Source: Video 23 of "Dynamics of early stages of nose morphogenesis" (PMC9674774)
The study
The author films living chicken embryos by time-lapse microscopy to follow how the tissues of the face, especially the nasal area, move and deform, and measures motion with particle imaging velocimetry (PIV).

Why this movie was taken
It records the tissue between the eye and presumptive nose (oculo-nasal area) before nose morphogenesis, to examine its movements on a short time scale. No treatment is mentioned. White light, no staining or fluorescence, so grey levels show surface relief and tissue texture only. Single panel; scale bar 200 µm. A black circle marks a region in the first frame; a grid of white symbols and line segments in the last appears to be a PIV motion overlay, not tissue. The paper says frames about 5 s apart are needed for such recordings; this movie's actual interval, duration, exact stage and orientation are not stated.

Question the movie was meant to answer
Does the oculo-nasal tissue move at this stage, and if so where, in what direction and with what time course?

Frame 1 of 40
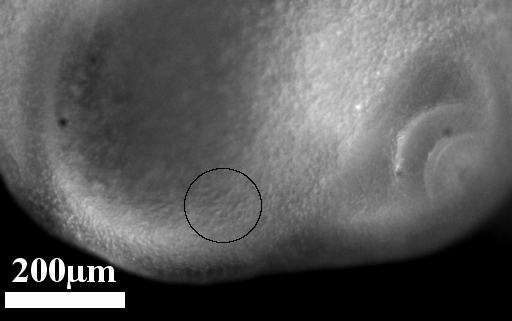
The oculo-nasal tissue is still a smooth, continuous sheet here: no nasal pit or raised nasal processes are visible between the eye and the rounded edge of the head. The eye is already well patterned, with nested arcs that are probably the optic cup rim around the lens. The broad dark area on the other side is probably the forebrain vesicle seen through its thin covering.

In chick embryos generally, this region is surface ectoderm lying over loose mesenchyme, largely derived from neural crest, with the forebrain and optic cup beneath. Part of the ectoderm thickens into the nasal placode, which later sinks to form a pit while the tissue around it rises. Placode cells can shorten their apices by actomyosin contraction, but growth of the brain and eye, mesenchymal movement and the pressure pulse of the heartbeat could also move or strain the sheet.

The surface has a cobbled relief of roughly cell-sized bumps. Inside the circled patch, about 130 µm across, it becomes fine, oblique ridges, perhaps from elongated cells or slight wrinkling under anisotropic tension. This relief gives PIV natural landmarks for testing whether the patch moves, and whether it drifts steadily, contracts or pulses. One frame cannot yet show any motion.

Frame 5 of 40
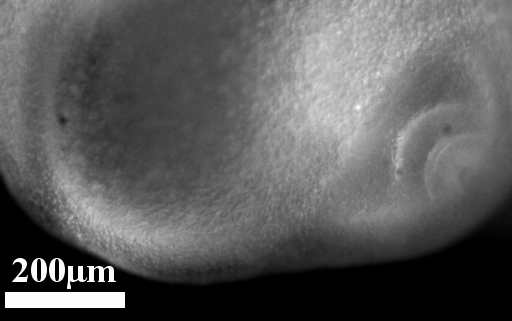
The oculo-nasal sheet has barely begun to show any movement, because the first four frames hold one image and frame 5 is the first new view. No pit, fold or raised rim forms. Across this single step, the relief along the forebrain border and in the circled patch shifts by about 1 µm toward the outer head margin relative to the lens. One step that small cannot be told from a slight change of focus or tilt, so it needs to continue before it counts as tissue movement.

The oblique ridges persist, which suggests they are a standing feature of the ectoderm, such as cell alignment or sustained tension, rather than a passing wrinkle. They also continue beyond the circled patch along the border of the forebrain, so my first note tied them too closely to that patch.

The intact texture gives no sign of cells changing neighbours or of marked apical shrinkage. If new frames are about 5 s apart, which is not stated for this movie, only about 5 s of tissue time has passed. That is very short for placode shaping.

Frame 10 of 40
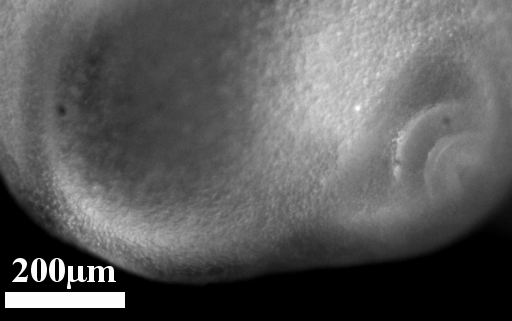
The oculo-nasal tissue is now creeping as a sheet, although its form is unchanged and no pit, fold or raised rim appears. Over these five steps, the relief along the forebrain border and in the circled patch moves about 2–3 µm toward the outer head margin relative to the lens. Tissue beside the eye moves about 2 µm the same way. The shift is in one direction at every step, at 0.4–0.6 µm per frame, so it is not a pulse. Neighbouring bumps travel together, which points to the sheet being carried or slowly turned rather than to cells crawling past one another.

A faster movement is that of small dark specks, one beside the forebrain, one over the optic cup and one at its rim. All travel about 15 µm together, away from the head margin. Such matched motion argues against migrating or dying cells. They are probably dust in the optical path, seen sliding because the frames were realigned on the embryo.

If so, the whole head drifts toward its margin and most of that was subtracted; the tissue creep is what remains. The changing granules at the optic cup rim follow one speck's passage, so they are not remodelling.

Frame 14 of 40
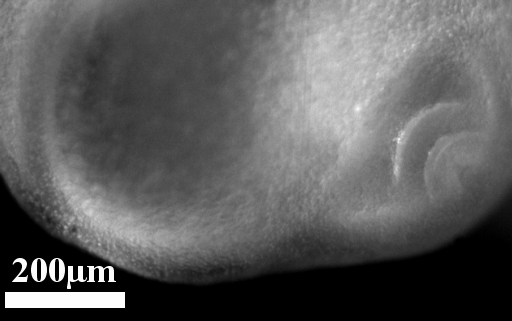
The oculo-nasal sheet keeps creeping toward the outer head margin through frame 13, by another 1 µm or so relative to the lens, with its bumps and ridges moving together. The relief over the forebrain border and beside the eye then softens abruptly at frame 14, but the optic cup rim and the cells near the outer head margin sharpen, so the focal plane probably moved; the ectoderm has not visibly smoothed or relaxed. Relief over the forebrain also jumps sideways by about 1 µm in that step, which is probably part of the focus change.

The dust reading is now stronger. The specks kept sliding at about 3 µm per frame, then jumped together by roughly 200 µm, one landing near the head margin. The optic cup rim is again a continuous bright line where one had shaded it, so nothing had remodelled there.

The whole head was therefore drifting steadily under the lens, from embryo growth, bending or specimen settling, and was probably recentred and refocused before frame 14. PIV vectors across that step would be unreliable.

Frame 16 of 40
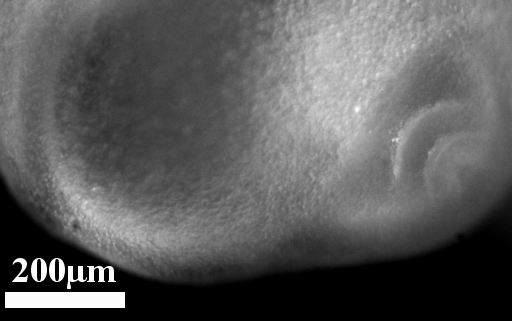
The oculo-nasal ectoderm has not re-formed its relief; the same standing texture comes back into focus. Bumps and oblique ridges along the forebrain border and beside the eye sharpen in steps over two frames, while cells near the outer head margin blur. This reciprocal change supports my earlier reading that frame 14 was a focus shift, not a relaxation of the sheet.

Because the head is domed, focus has moved from its lower edge back up to its crown. Either the objective was readjusted or the head is sinking slowly along the viewing axis, by settling or bending; one view cannot separate these.

Focus now nearly matches that of frame 13, which allows a fair comparison. Relative to the lens, the forebrain border, the circled patch and the tissue beside the eye lie about 2 µm closer to the outer head margin than they did then. The creep therefore survives the refocus and is not made by it. The specks at the margin slide together by about 7 µm, so sideways drift of the whole head also continues. No pit, fold or apical narrowing appears.

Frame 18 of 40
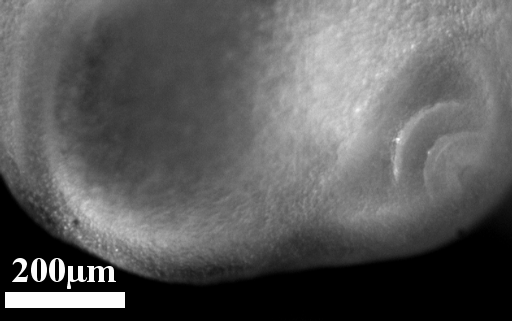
The oculo-nasal ectoderm keeps its shape while the head's depth relative to the focal plane changes again. At frame 17 the bumps and ridges over the forebrain border and beside the eye soften abruptly, while cells at the outer head margin and the optic cup rim sharpen. By frame 18 the ridges are partly back, with no pit or fold. The bright granule beside the eye dims at nearly the same place, so this is defocus, not loss of cells.

This nearly repeats frames 14 to 16. Gradual sinking with repeated refocusing would fit. So would a rhythmic rise and fall of the head, perhaps from heartbeat or body movement sampled too sparsely; two cycles cannot distinguish them.

The creep toward the head margin does not measurably advance across this step. Relief in the circled patch even shifts back by almost 1 µm, while the forebrain border stays level. Because the focus jumps at the same moment, neither a pause nor a local pull can be claimed. The margin specks keep sliding together at about 3 µm per frame without a jump, so whole-head drift probably continues.

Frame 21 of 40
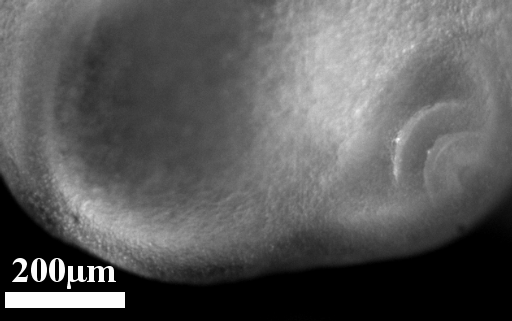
The oculo-nasal sheet resumes its creep without folding. Relative to the lens, the forebrain border and the circled patch move a little over 1 µm toward the outer head margin in these three steps, and the tissue beside the eye moves nearly 2 µm. Part of this may still be apparent, because the ectodermal ridges and bumps are slowly regaining sharpness while the bright grains of cells at the head margin soften. The texture itself is unchanged, so the tissue is passing through focus rather than wrinkling.

The timing bears on my last note. Relief was lost in a single step at frame 17 and returned partly in the next, then only slowly; after frame 14 it also took more than one frame to return. This lopsided pattern favours slow sinking of the head, by settling or bending, with occasional refocusing, over an even rise and fall. A sparsely sampled heartbeat is not excluded.

The margin specks still slide the same way, by roughly 2 µm per frame, slightly slower than before, so whole-head drift probably continues.

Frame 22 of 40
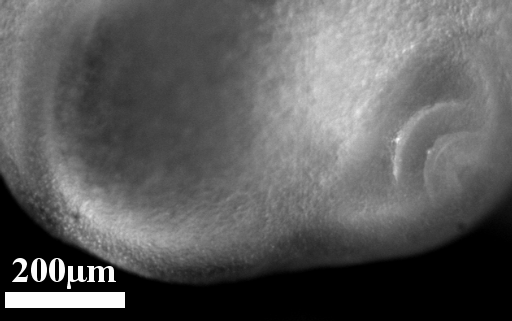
The oculo-nasal sheet continues its slow creep, but too little in one step to see by eye. The forebrain border and the circled patch move about 0.5–1 µm relative to the lens, again mainly toward the outer head margin, in line with the rate before the focus changes.

The gap between a bright spot beside the eye and the granules on the optic cup rim, roughly 80 µm, changes by well under 1 µm in this step. The tissue is therefore not visibly pulling away from the eye here. One step cannot exclude slow shortening that adds up over many.

The fine relief between forebrain and eye changes contrast slightly, probably from a small shift in depth rather than wrinkling or contraction of cell apices. No pit, fold or rim appears.

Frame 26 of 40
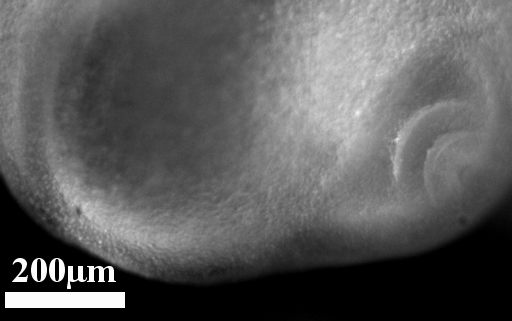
The oculo-nasal sheet flows as a coherent layer, without folding or drawing into a pit. Over these four steps, the forebrain border and the circled patch move about 3 µm relative to the lens, and the tissue beside the eye about half as far. The main direction is toward the outer head margin, with a smaller part toward the eye. Motion therefore weakens toward the eye, so the sheet is turning, shortening or tilting slightly rather than moving as one block. The oblique ridges travel with it and persist, so neighbouring cells are not visibly exchanging places.

The changes in surface detail look optical. From frame 23 a granule beside the eye brightens while the bright point on the lens edge fades, and neither changes place by more than about 1 µm. Eye-side relief sharpens slightly while grains at the head margin change little or soften, which still fits a domed head passing slowly through focus.

The two margin specks move about 10 µm in the same direction, keeping their spacing, so whole-head drift probably continues at 2–3 µm per frame.

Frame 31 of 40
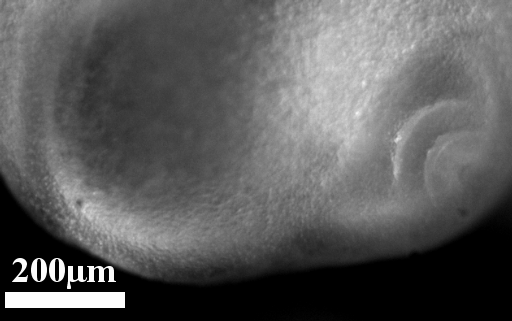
The oculo-nasal sheet keeps flowing toward the outer head margin, still without folding. Over these five steps, the circled patch moves about 3 µm relative to the lens, the forebrain border about 2.5 µm and the tissue beside the eye about 1.6 µm. The direction and rate match those before, so this is a steady creep, not a pulse.

Meanwhile the head moves slowly through the focal plane. Ectodermal bumps beside the eye sharpen gradually while the bright grains of cells at the far head margin fade, as in the slow phases after frames 14 and 17. This fits a domed head that is slowly settling or bending.

The gap between the granule beside the eye and the optic cup rim, roughly 80 µm, narrows by about 1%. That could be slight tissue shortening, or the surface turning away from the viewer.

The margin specks slide together by about 13 µm, so drift continues at 2–3 µm per frame. A small dark notch appearing at the head edge near the eye is probably another such speck, not an indentation of the ectoderm.

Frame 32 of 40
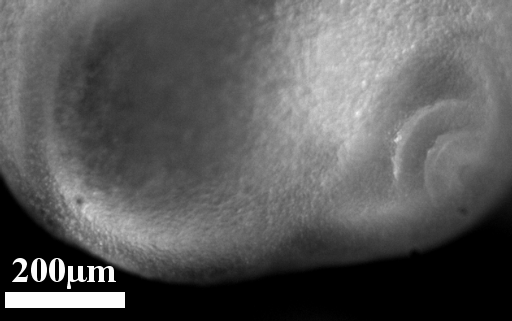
The oculo-nasal sheet does not visibly deform by eye over this interval, but it advances by the small amount its steady creep predicts. Relative to the lens, the forebrain border and the circled patch move about 0.5 µm toward the outer head margin, and the tissue beside the eye about half that. No fold, pit or indrawing appears.

At the far head margin, the bright grains, probably individual cells or their rounded surfaces, are marginally softer while relief elsewhere is slightly crisper. This continues the slow passage through focus and is not a new refocus. The same grains keep their places relative to one another, so these cells are not visibly rearranging or contracting.

The two margin specks shift together by another 2–3 µm. The dark notch near the eye moves the same way and now extends further over the tissue edge. That strengthens the view that it is a speck, not an indentation of the ectoderm, and that whole-head drift continues.

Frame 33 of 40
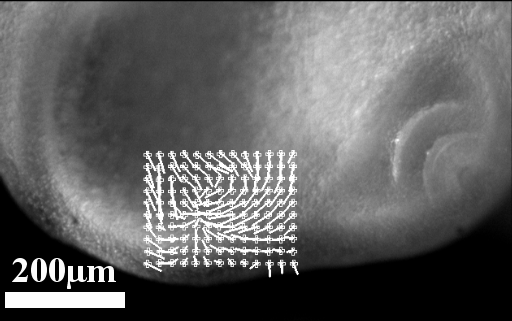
The oculo-nasal ectoderm may draw together toward a point at the forebrain border, near the outer head margin. This evidence comes from the PIV overlay, which is drawn on an earlier image, that of frame 20, so this is not a new moment in the tissue. If the symbols mark where each displacement starts, tissue on the eye side curves in, while tissue over the forebrain and near the margin also heads toward that point.

That reading fits the relief better than spreading does. Between the frames before the refocus at frame 17 and frame 20, the texture shifts slightly inward from both sides. The agreement is only moderate, however. Away from focus jumps, the sheet instead slides toward the head margin, turning toward the eye near the edge, and shortens along that direction but hardly across it. The inward pull from both sides may therefore be partly an effect of refocusing or tilt.

A true convergence could reflect contraction of ectodermal cells, perhaps in the future placode, or pull from deeper tissue. The lines are probably magnified, because most are longer than the displacements the relief shows by frame 20, and the outlying vectors at the head's edge are unreliable.

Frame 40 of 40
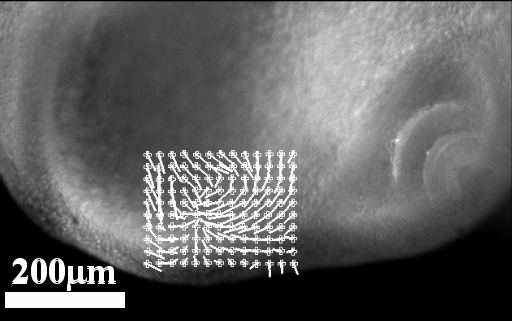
The tissue cannot be followed over this interval, because frames 33 to 40 hold one image, that of frame 20, with the PIV grid drawn on it. The grains of cells at the head margin, the eye granules and the drifting specks are all unmoved. This stillness therefore does not mean that the ectoderm or the head came to rest.

Overall, the recording shows no pit, fold or visible cell rearrangement, but the oculo-nasal sheet does move. From the first image to frame 32, the forebrain border and the circled patch creep about 15 µm relative to the lens, mainly toward the outer head margin, and the tissue beside the eye about 11 µm. The motion is steady, at roughly 0.5 µm per frame, without detectable pulsing outside the focus jumps.

The overlay adds a possible convergence on a point at the forebrain border, but it probably spans at least one refocus. Slow turning of the head, bending or settling could explain the sliding, as could real shortening of the sheet. Without a stated frame interval, its true speed remains unknown.

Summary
In chick embryos generally, nasal ectoderm thickens over crest-derived mesenchyme and sinks into a pit from about stage 17, after the lens placode at stage 14 [PMC4736041]. Here a lens and optic cup are present but no pit or raised process forms.

Frames 1–4 hold one image, so real motion runs from frame 4 to 32. In that time the oculo-nasal sheet creeps steadily toward the outer head margin relative to the lens: about 15 µm at the forebrain border and in the circled patch, and 11 µm beside the eye. Neighbouring bumps and ridges travel together, without visible cell rearrangement. Blurring at frames 14 and 17 is refocusing, not relaxation. Dust specks sliding 2–3 µm per frame show a larger whole-head drift, mostly removed by alignment.

Frames 33–40 hold frame 20 under a PIV grid. The interval is unstated; 5 s frames would make the real sequence about 2.3 minutes.

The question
Yes, the tissue moves. The forebrain side, its border and the eye-side tissue slide toward the head margin, the lens shifts the opposite way, and tissue near the edge turns toward the eye. Overall this is a rotation of about 1°. Around the circled patch the sheet also shortens 3–4% toward the margin, with little change across. The time course is steady, about 0.5 µm per frame, with no pulse seen outside the focus jumps. At 5 s per frame that would be about 6 µm per minute, fast for tissue shaping, so the interval may be longer or the head may be swinging. The overlay suggests convergence on a point inside the circled patch, but inward motion from both sides is clearest across the refocus at frame 17 and may be partly optical.

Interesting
1. Relief slides about 10 µm toward the head edge below the forebrain, while that edge shifts less than 2 µm. Either the sheet is compressing or the domed head is rolling over its rim. The motion is fairly certain; the cause is not. Imaging membranes in 3D, then inhibiting ROCK, would separate these. In zebrafish, olfactory placode cells actively converge [PMC5561127], so convergence here deserves that test.

2. A granule beside the eye and the optic cup rim draw closer by about 6–7 µm over an initial 87 µm. This could be shortening or foreshortening, and part falls near a refocus. Tracking in depth, or cutting between eye and nasal ectoderm, would show whether the eye pulls.

3. The ectoderm forms oblique ridges along the forebrain border but rounder bumps beside the eye, and both persist as the sheet moves. Cells may be elongated or under directional tension, perhaps from the growing brain. Segmenting cell outlines, measuring recoil after cuts and deflating the forebrain would test this.

